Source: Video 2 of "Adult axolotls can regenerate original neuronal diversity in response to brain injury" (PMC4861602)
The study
The authors remove a small piece of the dorsal pallium (part of the forebrain) from adult axolotls (Ambystoma mexicanum, wild type) and examine which cells are found there weeks later, their electrical activity, their connections and the tissue layout, compared with uninjured animals.

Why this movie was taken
It is the uninjured control for calcium imaging; a companion movie shows injured pallium. A 300 µm live brain slice, kept ex vivo, was loaded with the calcium dye Fluo-4 (grey, brighter when calcium rises). No stimulation is mentioned. Single panel, labelled "Uninjured". V, ventricle; DP, dorsal pallium; the dotted lines were added by the authors and are not explained. Slices were imaged on a Zeiss Cell Observer for 10 min at 3 frames per second; playback speed, and whether the file covers the full 10 min, are not stated. Many file frames are repeats. No clock or scale bar is visible.

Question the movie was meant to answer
Does the Fluo-4 signal of individual cells in uninjured dorsal pallium change over time, and if so, in which cells and how?

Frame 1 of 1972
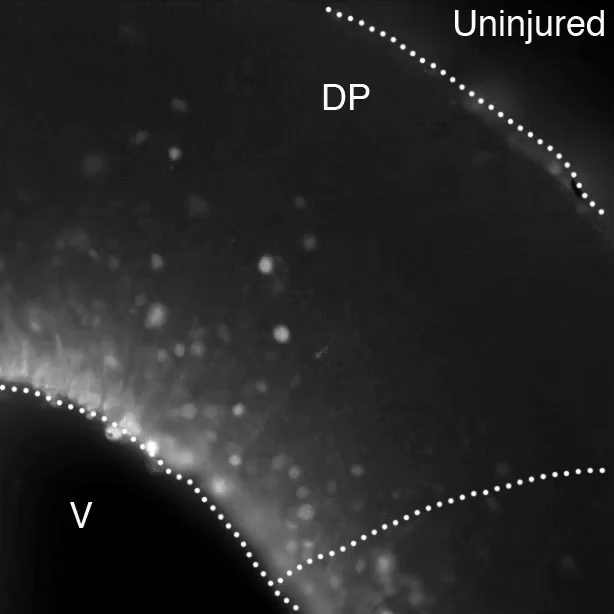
The dorsal pallium spans the forebrain wall from the fluid-filled ventricle to the outer brain surface. In salamanders, ependymoglial cells line the ventricle, act as neural progenitors and send radial processes outward; most neuronal bodies lie just beyond them, and their dendrites and axons fill a cell-poor outer neuropil. This slice fits that plan: a dye-rich band with fine radial streaks hugs the ventricle, probably ependymoglia and closely packed cells, while discrete round cell bodies scatter outward and thin out toward the dim outer zone. The dotted lines probably trace the two surfaces and the border with a neighbouring pallial region.

Neurons that fire open voltage-gated calcium channels, so Fluo-4 in the soma should brighten quickly and then fade as pumps and exchangers clear the calcium. Glia can also raise calcium, usually more slowly, by releasing it from internal stores. With no stimulus mentioned, the recording asks which cells show such changes spontaneously in uninjured tissue.

For now, a few somata and some cells at the ventricular edge outshine their neighbours. One frame cannot separate high calcium from heavier dye loading, shallower depth or cutting damage, so this is only a baseline, and neuronal identity remains an inference from position and shape.

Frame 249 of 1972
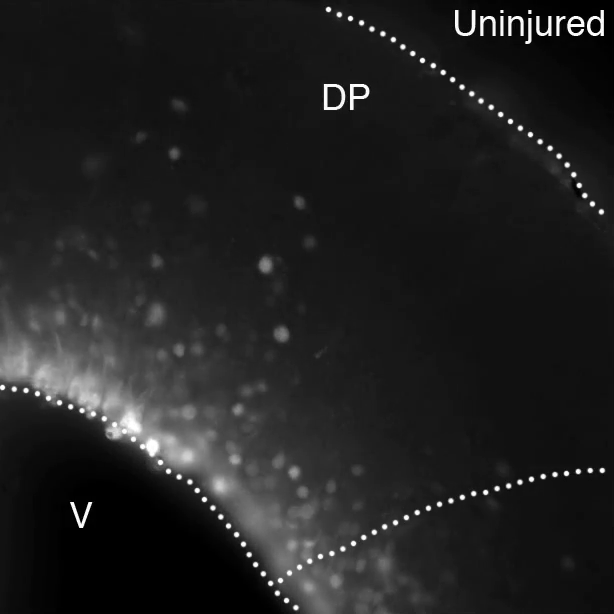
Individual cells of the uninjured pallium change their Fluo-4 signal without any stated stimulus, and they do so independently. One soma far out toward the neuropil nearly doubles its signal around frame 213 and stays bright, and one near the lower regional border rises by almost half. A pair midway out from the ventricle flickers up and down several times, and a middle-zone soma rises by about 40% near frame 80 and loses half of that within some 25 file frames. Others only fade: the two brightest outer somata lose about a fifth and a quarter of their signal, much like the tissue around them, which fits bleaching. A focus shift cannot single out one cell and then reverse, so these are calcium transients, probably neuronal firing or synaptic input opening calcium channels, although release from internal stores could also drive the slower ones.

At the ventricular edge, a cell cluster and a neighbour brighten early and stay bright, while much of the radial band around them fades. A sustained rise could be slow store release in ependymoglia, but calcium overload in cells damaged by slicing, or dye accumulation, could look the same. The cluster also reaches the top of the grey scale, which would hide any later rise. A return to baseline would argue against damage.

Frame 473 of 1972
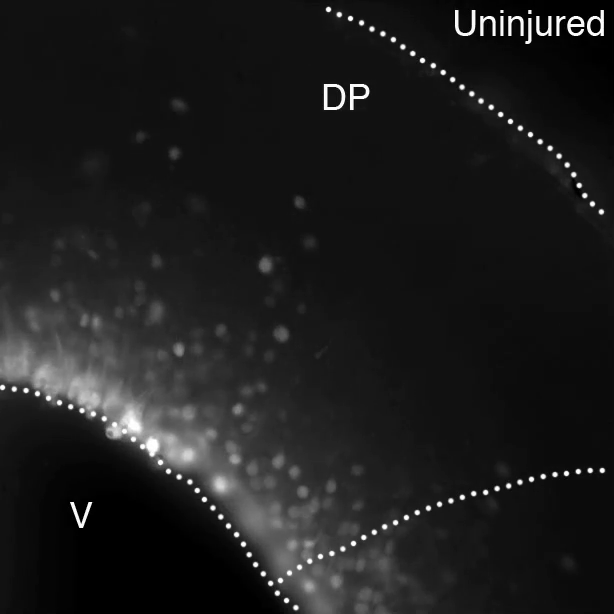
Calcium activity in the pallium stays sparse and cell-by-cell, with no wave or synchronous rise crossing the tissue, and many of the transients now recover. A soma beyond the ventricular band, far from the regional border, climbs to nearly twice its level by about frame 270 and falls most of the way back within some 80 file frames. The flickering pair rises again one cell after the other, and an outer soma jumps by about 40% near frame 365 and loses half of that within some 30 file frames. Rise and recovery in single cells rule out bleaching and make damage unlikely in them; they fit independent spontaneous activity, probably in neurons. In other brain slices putative neurons also show slow store-driven transients that persist when firing is blocked (PMC3893197), so the slower ones need not be spike trains.

Other cells hold their rise: a soma just beyond the ventricular band brightens by more than a third near frame 385 and stays up while its neighbours fade, and another, farther along the band, emerges near frame 333.

At the ventricle, the brightest cells show no clear return to baseline, so slow glial calcium, damage and dye accumulation all remain possible. A rounded cell near the edge, farther toward the regional border, also creeps up slowly, so sustained rises are not confined to the first cluster.

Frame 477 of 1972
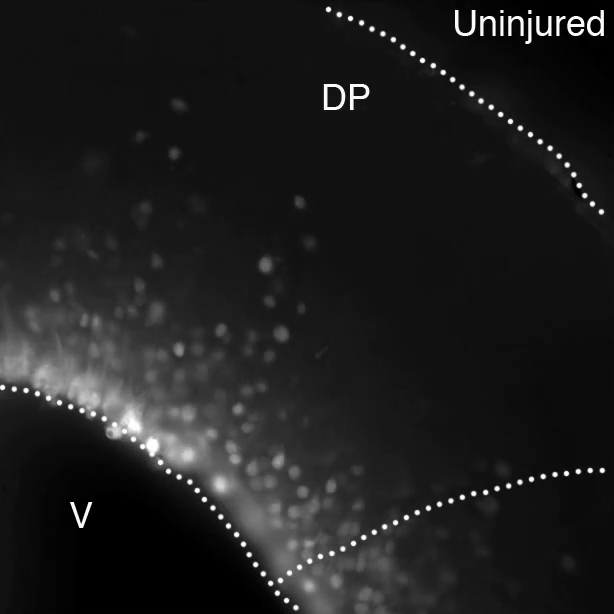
Many scattered pallial cells now raise their calcium almost together, over only four file frames, so this is a population event rather than isolated cell activity. Nearly 60 of about 240 tracked cell-sized spots gain at least 10%, from the middle of the cell zone, where one changes from barely visible to distinct, to the cluster near the regional border and cells beyond it; several faint cells just outside the ventricular band emerge too. Focus shift or a lamp change is unlikely, because the tissue does not move and non-responding cells, including the brightest outer somata, stay within about 1% of their level.

Such a fast, shared rise fits neurons firing together, probably recruited through recurrent excitatory synapses, with calcium entering through voltage-gated channels. Shared input or electrical coupling could also synchronise them; radial glia elsewhere also show coupled calcium waves (PMC8706707), but the responders here are mostly scattered somata. These two frames resolve no starting point or direction of spread. The brightest ventricular cells do not visibly join. For the cluster this means little, since it is already at the top of the grey scale, but the rounded cell and a neighbour below that limit also stay flat.

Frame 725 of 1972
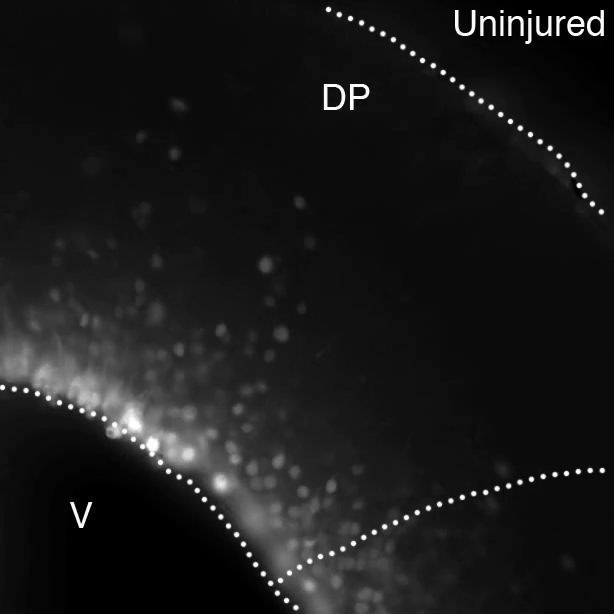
The scattered pallial cells finish the shared rise and then lower their calcium again. The rise comes in two steps and peaks near frame 485. By then about 65 of some 240 tracked cell-sized spots are up, most by 10 to 40%. At frame 477, cells in the dorsal pallium had made about 86% of their rise, but cells beyond the regional border only about half, so activity may have reached that side slightly later. Most cells lose half the rise within about 16 file frames of their peak and are back at their earlier level by about 550. Such full recovery is expected once firing stops, as channels close and pumps and exchangers remove calcium, and it argues against damage or dye accumulation as the cause. Two cells, one near the border and one beyond it, rise by 60 to 70%, peak later and take well over 100 file frames to recover, as if their calcium load were larger or their clearance slower.

No second shared rise occurs, but single cells stay active: an outer soma near frame 609 and two middle-zone somata near 690 and 709 brighten alone. The slow tissue-wide dimming after about frame 550 is mainly bleaching.

The brightest ventricular cells stay bright, and the rounded one toward the border gains about 10% while other cells fade. This separates their sustained signal from the population transient, but still cannot distinguish prolonged glial calcium from damage, heavy dye loading or a slow shift in depth.

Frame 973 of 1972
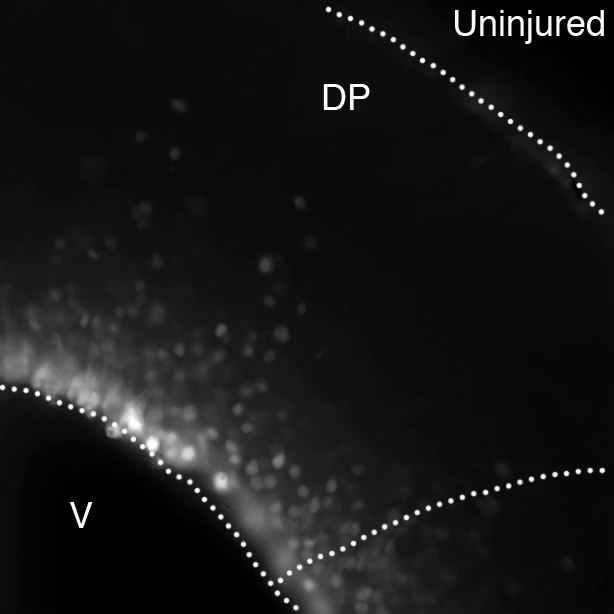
The pallium shows no second population event, but it is not silent: single cells keep raising their calcium. At least seven of the tracked somata brighten by roughly 15 to 45%, each at its own time. One just beyond the ventricular band rises near frame 745 and stays up with fluctuations. A middle-zone soma fires a series of separate transients. Another nearby climbs in two steps from about 835 and remains high, and a bright cell closer to the regional border rises near 905 and recovers within some 50 file frames. Their neighbours hold steady or dim at the same time, so bleaching or focus cannot explain the rises. Independent timing fits spontaneous firing or store release in individual cells, without the recruitment that produced the shared event.

Most other somata dim slowly together, by about 10%, which is probably bleaching. One of the brighter middle-zone somata instead creeps up slightly, which could be a slow calcium rise or a small change in depth.

The brightest ventricular cells still show no return to baseline. Such prolonged brightness makes a single calcium transient less likely, and favours heavy dye loading or lasting calcium elevation, including from slicing damage. Their location fits ependymoglia, but this steady signal is not itself evidence of glial signalling.

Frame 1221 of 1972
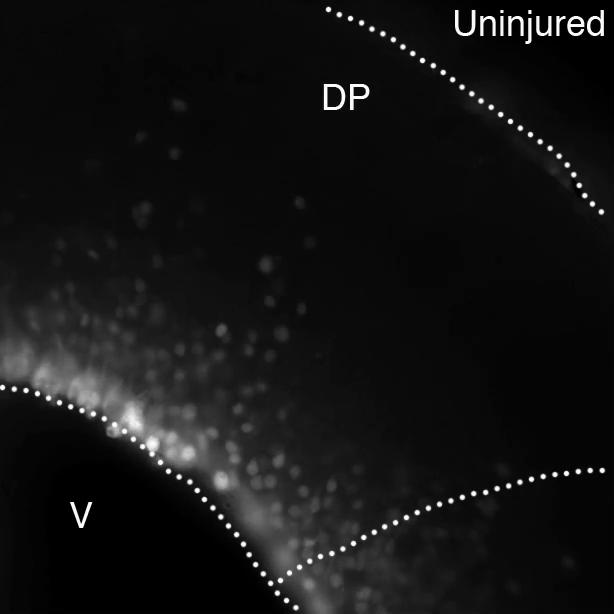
The uninjured pallium still shows isolated calcium transients, but no second shared rise. A soma beyond the ventricular band brightens by about a quarter near frame 1037 and sinks back. Another rises by about 40% from frame 1173. The soma that kept firing separate transients, and the one that stayed up with fluctuations, each rise again by about a fifth near frame 1190. The last three begin within some 30 file frames of one another, but three cells are too few to call a coordinated event. The middle-zone soma that climbed in two steps peaks near frame 1000 and then declines. These cells change while their neighbours do not, which fits spontaneous activity in a small number of cells.

Nearly all other cells dim slowly, by about 12%, as expected from bleaching of Fluo-4. Neurons among them could still fire at a low rate without leaving a visible somatic signal.

The brightest ventricular cells now dim too, gradually and without a sharp drop, including the rounded one toward the regional border. Part of the cluster had been held at the top of the grey scale and only now falls clearly below it. All still outshine their neighbours, so this is not a clear return to baseline. Bleaching, slow calcium clearance or dye leakage could each contribute, and lasting overload or heavy dye loading remains possible.

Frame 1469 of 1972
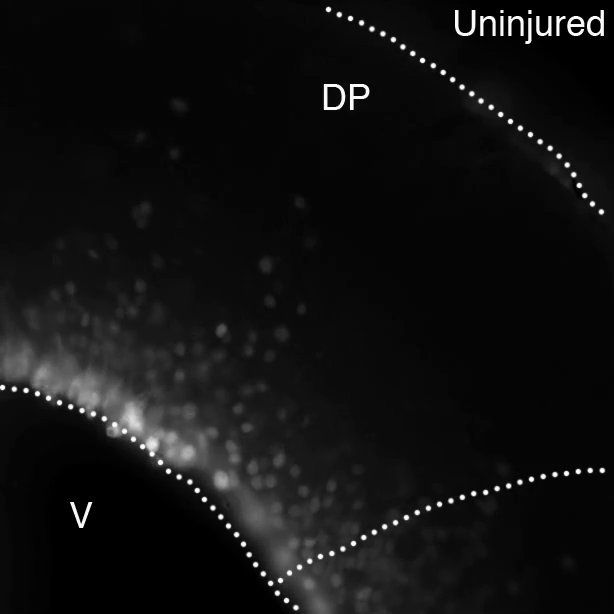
The pallium keeps a low level of cell-by-cell calcium activity and again shows no shared event. A faint soma toward the regional border emerges near frame 1257, brightening by about 28%, and then stays up. The soma just beyond the ventricular band that has been active repeatedly brightens slightly near 1300 and again near 1335, and a faint middle-zone soma begins a rise of about a quarter near 1430. The soma that brightened strongly in the previous interval fades back, so its rise was a transient. The same cell bodies keep their positions and outlines, so changing focus is unlikely to explain single-cell rises. Whether the lasting ones report continued firing, slow store release or delayed clearance cannot be told from Fluo-4 alone.

Nearly all other cells dim by about 11%, with bleaching the simplest cause. The fading dye makes small transients harder to detect, so low-rate firing could go unseen.

The brightest ventricular cells also continue to fade gradually, the rounded cell toward the regional border at about the same rate as the tissue, yet they still outshine their neighbours. With no abrupt fall or renewed rise, they give no sign of active calcium signalling here, and bleaching of heavily loaded cells fits, though slow clearance or dye leakage could add to it.

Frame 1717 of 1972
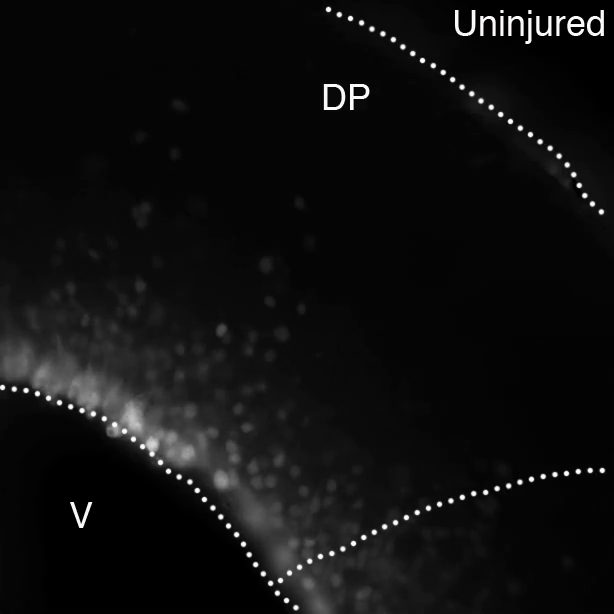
The pallium is now almost quiet: no shared rise appears, and only two scattered somata in the outer part of the cell zone, close to each other, show clear changes. One, which was already active earlier, brightens near frame 1470, recovers, and brightens again by about 20% near 1633. Its fainter neighbour, raised since the previous interval, rises once more near 1605. They do not peak together at each rise, so they need not be coupled. The remaining cell bodies keep their places and relative brightness while fading together by about 12%, as expected if bleaching acts on cells near resting calcium. Neurons can be silent or fire at low rates in this state, because pumps and exchangers hold somatic calcium low between occasional spikes, and the weaker dye signal makes small transients easier to miss.

The ventricular cells, including the bright cluster and the rounded cell toward the regional border, also dim gradually without a separate drop or rebound. Cells at the ventricle and most scattered somata now share the same slow course, which strengthens bleaching as the main explanation, although slow dye leakage could look similar. The heavier signal at the ventricle therefore probably reflects dye loading or lasting calcium elevation more than ongoing glial signalling.

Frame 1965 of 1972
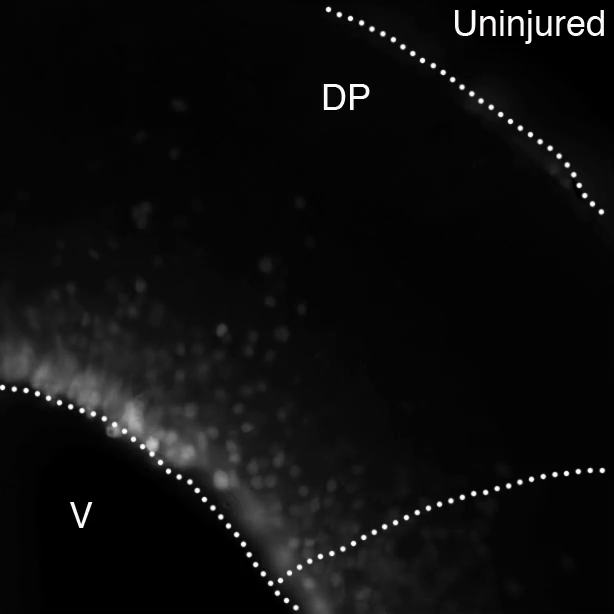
The uninjured pallium ends the recording quiet: no soma brightens and no second shared rise appears. Scattered cells and ventricular cells keep their outlines and brightness order while dimming together by about 12%, which still fits bleaching of dye in cells near a steady calcium level. The brightest ventricular cells never return to the level of their neighbours, so damage or heavy loading cannot be excluded.

Taken together, the movie shows Fluo-4 rising and recovering in individual cells, one abrupt rise shared by many scattered somata and followed by fast recovery, and then further single-cell transients that become rarer until none is seen here. The shared rise is the best evidence here for a connected, spontaneously active neuronal network, but one episode cannot set a rate, and without a neuronal marker or a firing blocker the cell type and the synaptic cause remain inferences. The dwindling activity may reflect naturally rare events, declining slice health, or fading dye that hides small transients.

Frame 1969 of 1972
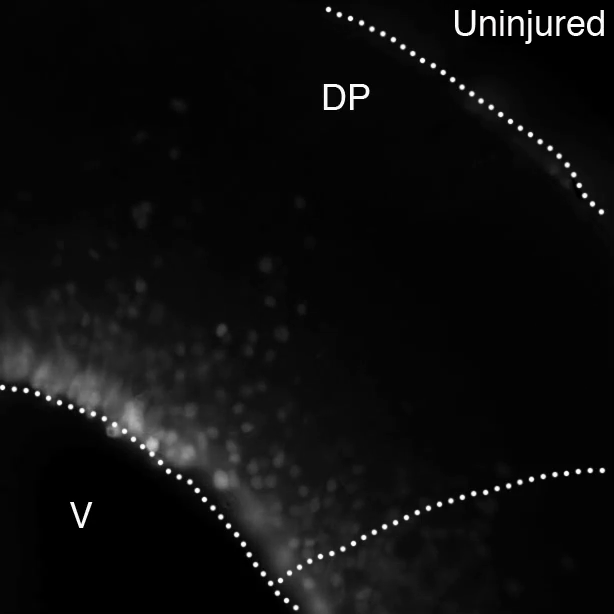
The uninjured pallium does not visibly change over these last four file frames: the scattered somata, including the brightest one in the middle of the cell zone and its dimmer neighbours, keep their signal, as do the ventricular cells. The shared rise seen earlier developed over an equally short step, so this pair of frames would have shown an event of that size and speed. Its absence means that the network is not in a coordinated episode at this moment, and that these somata are near a steady calcium level, with entry and removal probably in balance.

The steady signal also fits bleaching as the cause of the late dimming, since a loss that gradual should be invisible over so few frames. Because many file frames are repeats, this interval may hold very few real images, so it says little about low-rate firing in single neurons.

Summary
In the uninjured pallium, probable ependymoglia and tightly packed cells line the ventricle, and scattered somata, probably mostly neurons, lie beyond them; axolotl ventricular cells are GFAP-positive with processes reaching the outer surface, and NeuN-positive neurons sit between these (PMC3554517). Fluo-4 reports calcium that enters through channels or leaves stores and is then removed by pumps and exchangers. Times are file frames, because playback speed is unknown.

From frames 1 to 473, individual somata rose and often recovered, each at its own time, while several ventricular cells brightened and stayed bright. Between 473 and 485, about 65 of some 240 tracked cell-sized spots brightened almost together, most by 10 to 40%. Most lost half of this within about 16 frames of their peak and were back at their earlier level by about 550, a clean transient; two cells near and beyond the regional border recovered much more slowly. No second shared rise followed, but single cells kept showing transients of roughly 15 to 45% until about 1660, ever more rarely. From 1717 to 1969 none was seen. Most other cells dimmed slowly throughout, mainly through bleaching, and as the background haze faded, dim somata became easier to see without any calcium change.

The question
Yes: Fluo-4 changes in individual cells of uninjured dorsal pallium. The changing cells are mainly scattered somata beyond the ventricular band. They show three patterns: transients in single cells that recover within some tens of file frames, rises that hold for hundreds of frames, and one shared event. Neighbours that stay level or fade exclude bleaching, lamp or focus as the cause. Many cells, including the two brightest outer somata, only fade. Some ventricular cells rise early and stay high instead.

The movie cannot give spike timing, a rate for shared events or the fraction of neurons that are active, and small late transients may be lost as the dye fades. Without a neuronal marker or firing blocker, cell identity and mechanism remain inferred. Cultured axolotl pallial cells do show spontaneous calcium events (PMC12177116), but slow transients in putative neurons of mouse striatum can persist without firing (PMC3893197).

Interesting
1. The shared event crosses the dotted regional border, and cells beyond it lag: at 477 they had made about half of their rise, against about 86% in the dorsal pallium. Neighbouring pallial regions may be functionally coupled, with activity spreading toward the border. I am confident that the event is real, since it is cell-shaped, brief and absent from non-responding cells, but confidence in the direction is low to moderate, with one event and compressed video. The injured companion movie has a smaller, more local shared rise. Raw full-rate traces would test the spread; tetrodotoxin and glutamate-receptor blockers would test firing and synaptic drive.

2. Some ventricular cells brighten early and still outshine their neighbours at 1969, apparently outside the population event. This could mean slow ependymoglial calcium signalling, damage or dye accumulation. I am fairly sure of the persistence, but unsure of the cause, and part of the brightest cluster is at the top of the grey scale until about 1000, which hides its changes. GFAP or Sox2 staining after imaging, a viability dye, a ratiometric indicator and store depletion could separate these.

3. A middle-zone soma joins the shared event, recovers most of the way, then brightens slowly from about 600 to 1270 while other cells bleach, and ends among the brightest scattered cells. It may hold slowly rising calcium, or be drifting into focus. Confidence in the rise is high, in its cause low. Z-stacks with a calcium-insensitive reference dye, plus patch recording, would distinguish these.

